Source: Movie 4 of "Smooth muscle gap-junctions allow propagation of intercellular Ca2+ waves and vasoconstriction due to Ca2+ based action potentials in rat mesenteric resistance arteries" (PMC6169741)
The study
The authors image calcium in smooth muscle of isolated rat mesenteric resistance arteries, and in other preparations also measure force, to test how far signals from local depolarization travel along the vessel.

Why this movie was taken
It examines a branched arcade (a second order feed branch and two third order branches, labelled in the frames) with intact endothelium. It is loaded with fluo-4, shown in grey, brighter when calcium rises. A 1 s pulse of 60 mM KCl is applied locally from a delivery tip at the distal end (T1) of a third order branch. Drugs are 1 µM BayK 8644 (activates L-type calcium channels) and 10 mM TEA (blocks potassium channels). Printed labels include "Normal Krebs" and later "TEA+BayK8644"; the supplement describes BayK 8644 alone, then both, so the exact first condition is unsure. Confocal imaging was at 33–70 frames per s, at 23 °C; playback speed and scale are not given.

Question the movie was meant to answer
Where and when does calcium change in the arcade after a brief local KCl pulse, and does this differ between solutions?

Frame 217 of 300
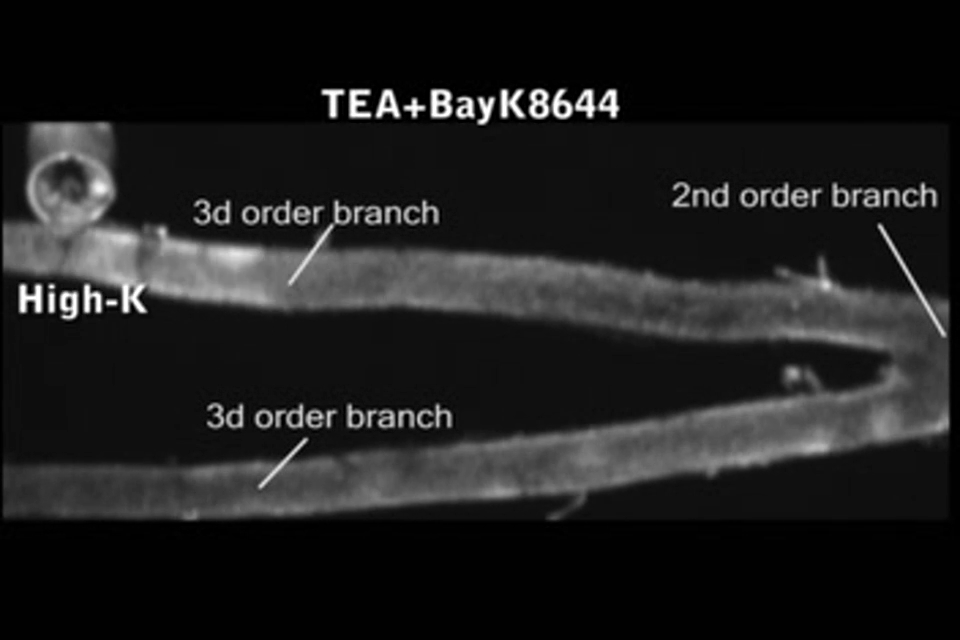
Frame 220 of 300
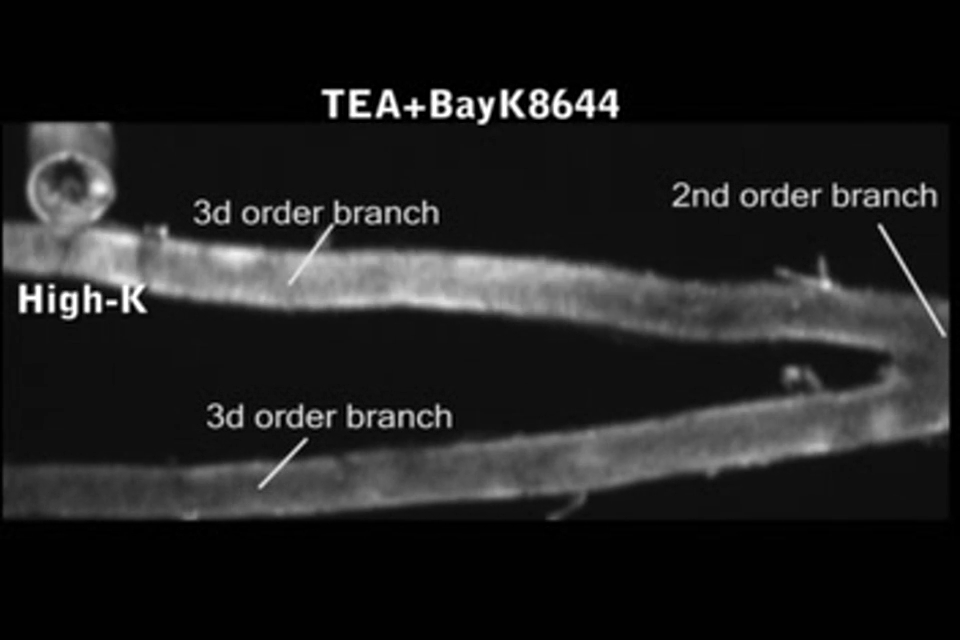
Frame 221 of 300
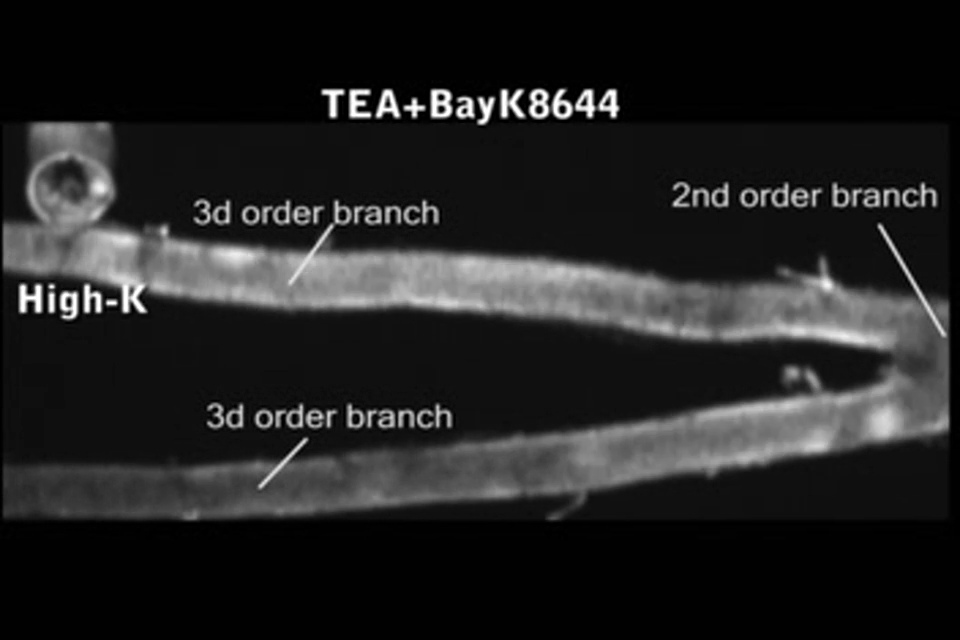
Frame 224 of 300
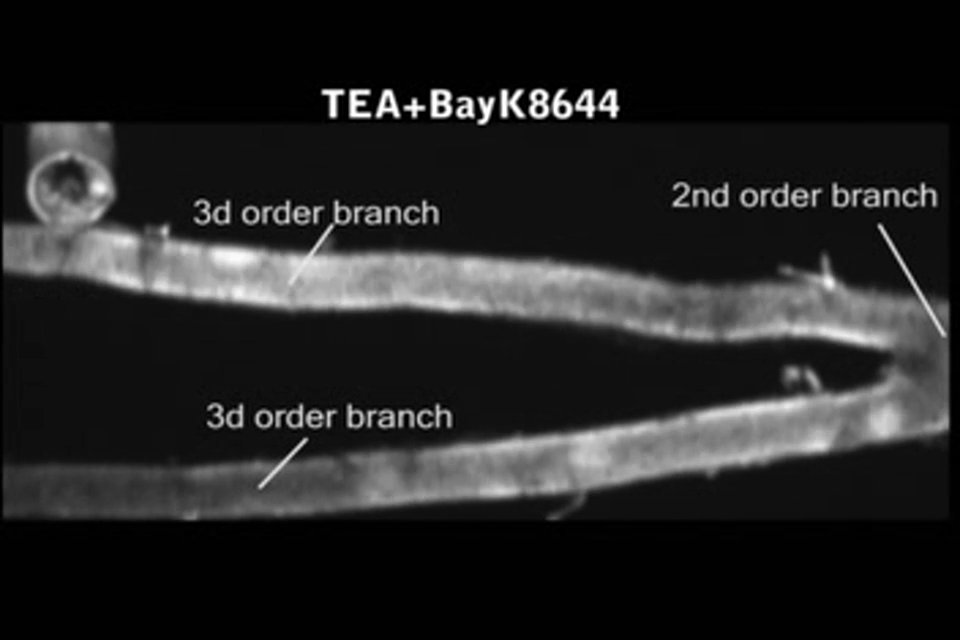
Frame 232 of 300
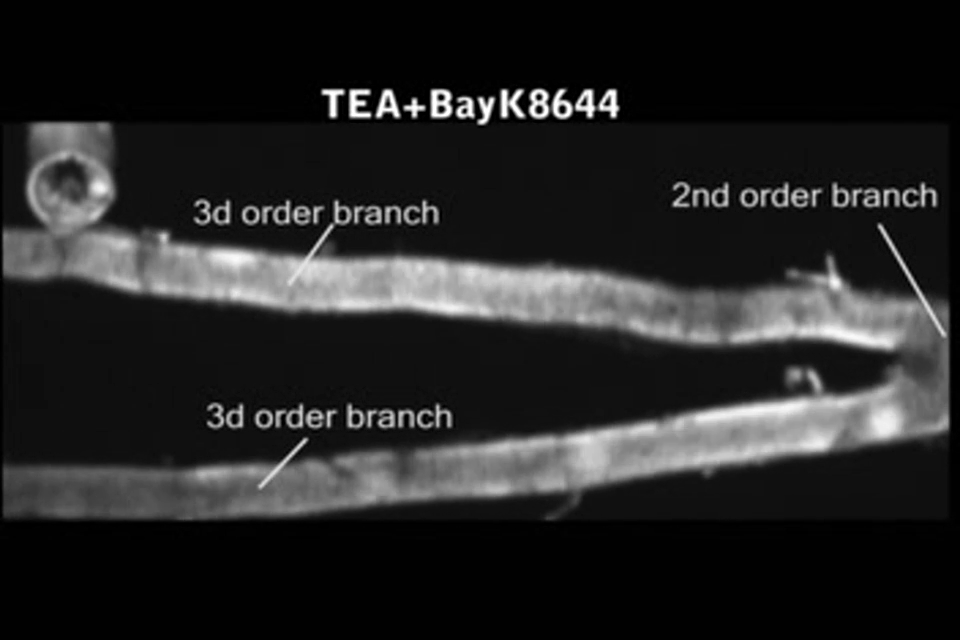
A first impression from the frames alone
One potassium pulse launches two successive propagating spikes, although the previous pulse launched one. Seen: in TEA+BayK8644, a second calcium step starts near the tip around frame 223, while the previous front is still in the sister branch, and follows it through the arcade. The earlier pulse (frames 129-148) gave one front although its label lasted slightly longer (10 frames against 8). Known: potassium channel block and BayK 8644 favour re-excitation. Inference: the stimulated zone acts as a brief pacemaker while depolarized, and spike count may be history dependent (residual drug-modified channel state, or a larger delivered dose). Missing frames near 220-221 could make the label look shorter than the pulse.

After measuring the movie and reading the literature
One potassium puff launches two artery calcium waves
In a drug-treated rat artery, the second of two brief potassium puffs set off two calcium waves where the first set off one; repeated firing in these drugs is already reported in the paper, and why the two puffs differed cannot be told from this movie.

The tests that would decide the cause cannot be run here: there is no delivery record, raw timing, voltage trace or repeat of equal pulses. What follows separates what is seen from what is guessed.

Seen. With potassium channels blocked and L-type calcium channels favoured open, one of two pulses in this arcade launched two propagating calcium fronts and the other launched one. The kymograph shows this along both branches. The second front adds about 0.25 F0 in the upper branch and 0.20 in the lower, in every column beyond the stimulated zone. It moves, the delivery tip does not, and it continues long after the splice, so it is not an editing or focus effect.

The reader's argument from pulse length fails. The labels last 10 and 8 frames, but about 4.4 frames are missing inside the second relative to pulse 1. Pulse 1 has smaller jumps of its own, so neither true length is known.

The vessel's response near the tip differed between pulses, but not simply in strength. On the junction side, at x 72-119 px, pulse 2 gave a first step up to 1.87 times that of pulse 1 and began rising before its label. On the far side of the tip, at x 0-23, it was smaller, 0.72 times, and pulse 1 had a one-frame early rise too. A displaced, longer or larger jet would fit; so would changed excitability. My first reading of a stronger pulse is therefore narrowed and given even odds.

Inferred. The stimulated zone most likely stayed depolarized past its refractory period and fired again. The launching event itself is hidden: a step near the tip at frame 220 and the front leaving at 222-224 lie on either side of the splice.

In other movies, the one other pulse in these drugs also gave two waves from the stimulated end, then one from the other end. Spontaneous waves were single in Movie 6, but a spontaneous event in Movie 7 had more than one peak. Potassium without the drugs gave no propagating wave in Movie 3.

The paper already contains the behaviour: 'spike(s)' for this movie, two consecutive waves from one pulse in the Fig. 5 and Movie 5 legends, and spike bursts in Fig. 3. It plots only single peaks for the arcade. What remains unreported is a one-then-two contrast in one vessel, which cannot support history dependence. Verdict: correct observation, known behaviour, undecided cause for the difference.

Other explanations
1. Wash-in or history raises excitability at equal dose. For: the paper says solitary spikes develop into bursts; distant steps were 8-11% larger. Against: the change is concentrated near the tip and uneven there. Likelihood 0.4, not exclusive with a different jet.
2. Chance spontaneous wave. For: over half of arteries fire spontaneously, and Movie 7 shows a multi-peak spontaneous event. Against: it starts at the stimulated zone soon after the first front, and no other wave occurs in frames 69-300. Likelihood 0.07.
3. Reflection or re-entry. Against: the second front starts at the tip side while the first is still travelling; no returning front is seen. Likelihood below 0.02.
4. Splice, movement or brightness artefact. Against: moving front long after the splice, fixed tip. Likelihood below 0.02.

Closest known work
Nearest, opened: PMC6169741 (the source). Same: drugs, 1 s KCl pulse, two consecutive waves from the stimulated end (Movie 5, denuded segment). Left as new: only that it also occurs in the intact arcade and that two successive pulses there gave one and then two; n=1.
PMC7418934 (passages opened): bursts of action-potential-like spikes in rat mesenteric arteries with NO synthase blocked, faster on BK block. Differs: driven by phenylephrine; no local KCl pulse in passages read.
PMC4978975 (passages opened): fast voltage-driven calcium wave along vascular muscle cells after local mechanical or KCl stimulation. Differs: no double response in passages read.

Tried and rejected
Label length as a measure of dose: rejected, frames are missing inside label 2 and calcium rises before it. A uniformly stronger second pulse (my first reading): narrowed, because the step ratio is 0.72 at x=0-23 and pulse 1 also has a one-frame pre-rise. Slower second front in the sister branch (58 v 71-73 px per frame): not claimed, fit residual 0.52 and uneven frame times. An exact interval between fronts: not claimed; apparent lags of 6.2 (upper) and 12.5 frames (distal lower) differ mostly through the missing frames. Tip movement: rejected, 0.2 px or less. Missing tests that cannot be run: delivery record, raw timestamps, voltage, repeated equal pulses.

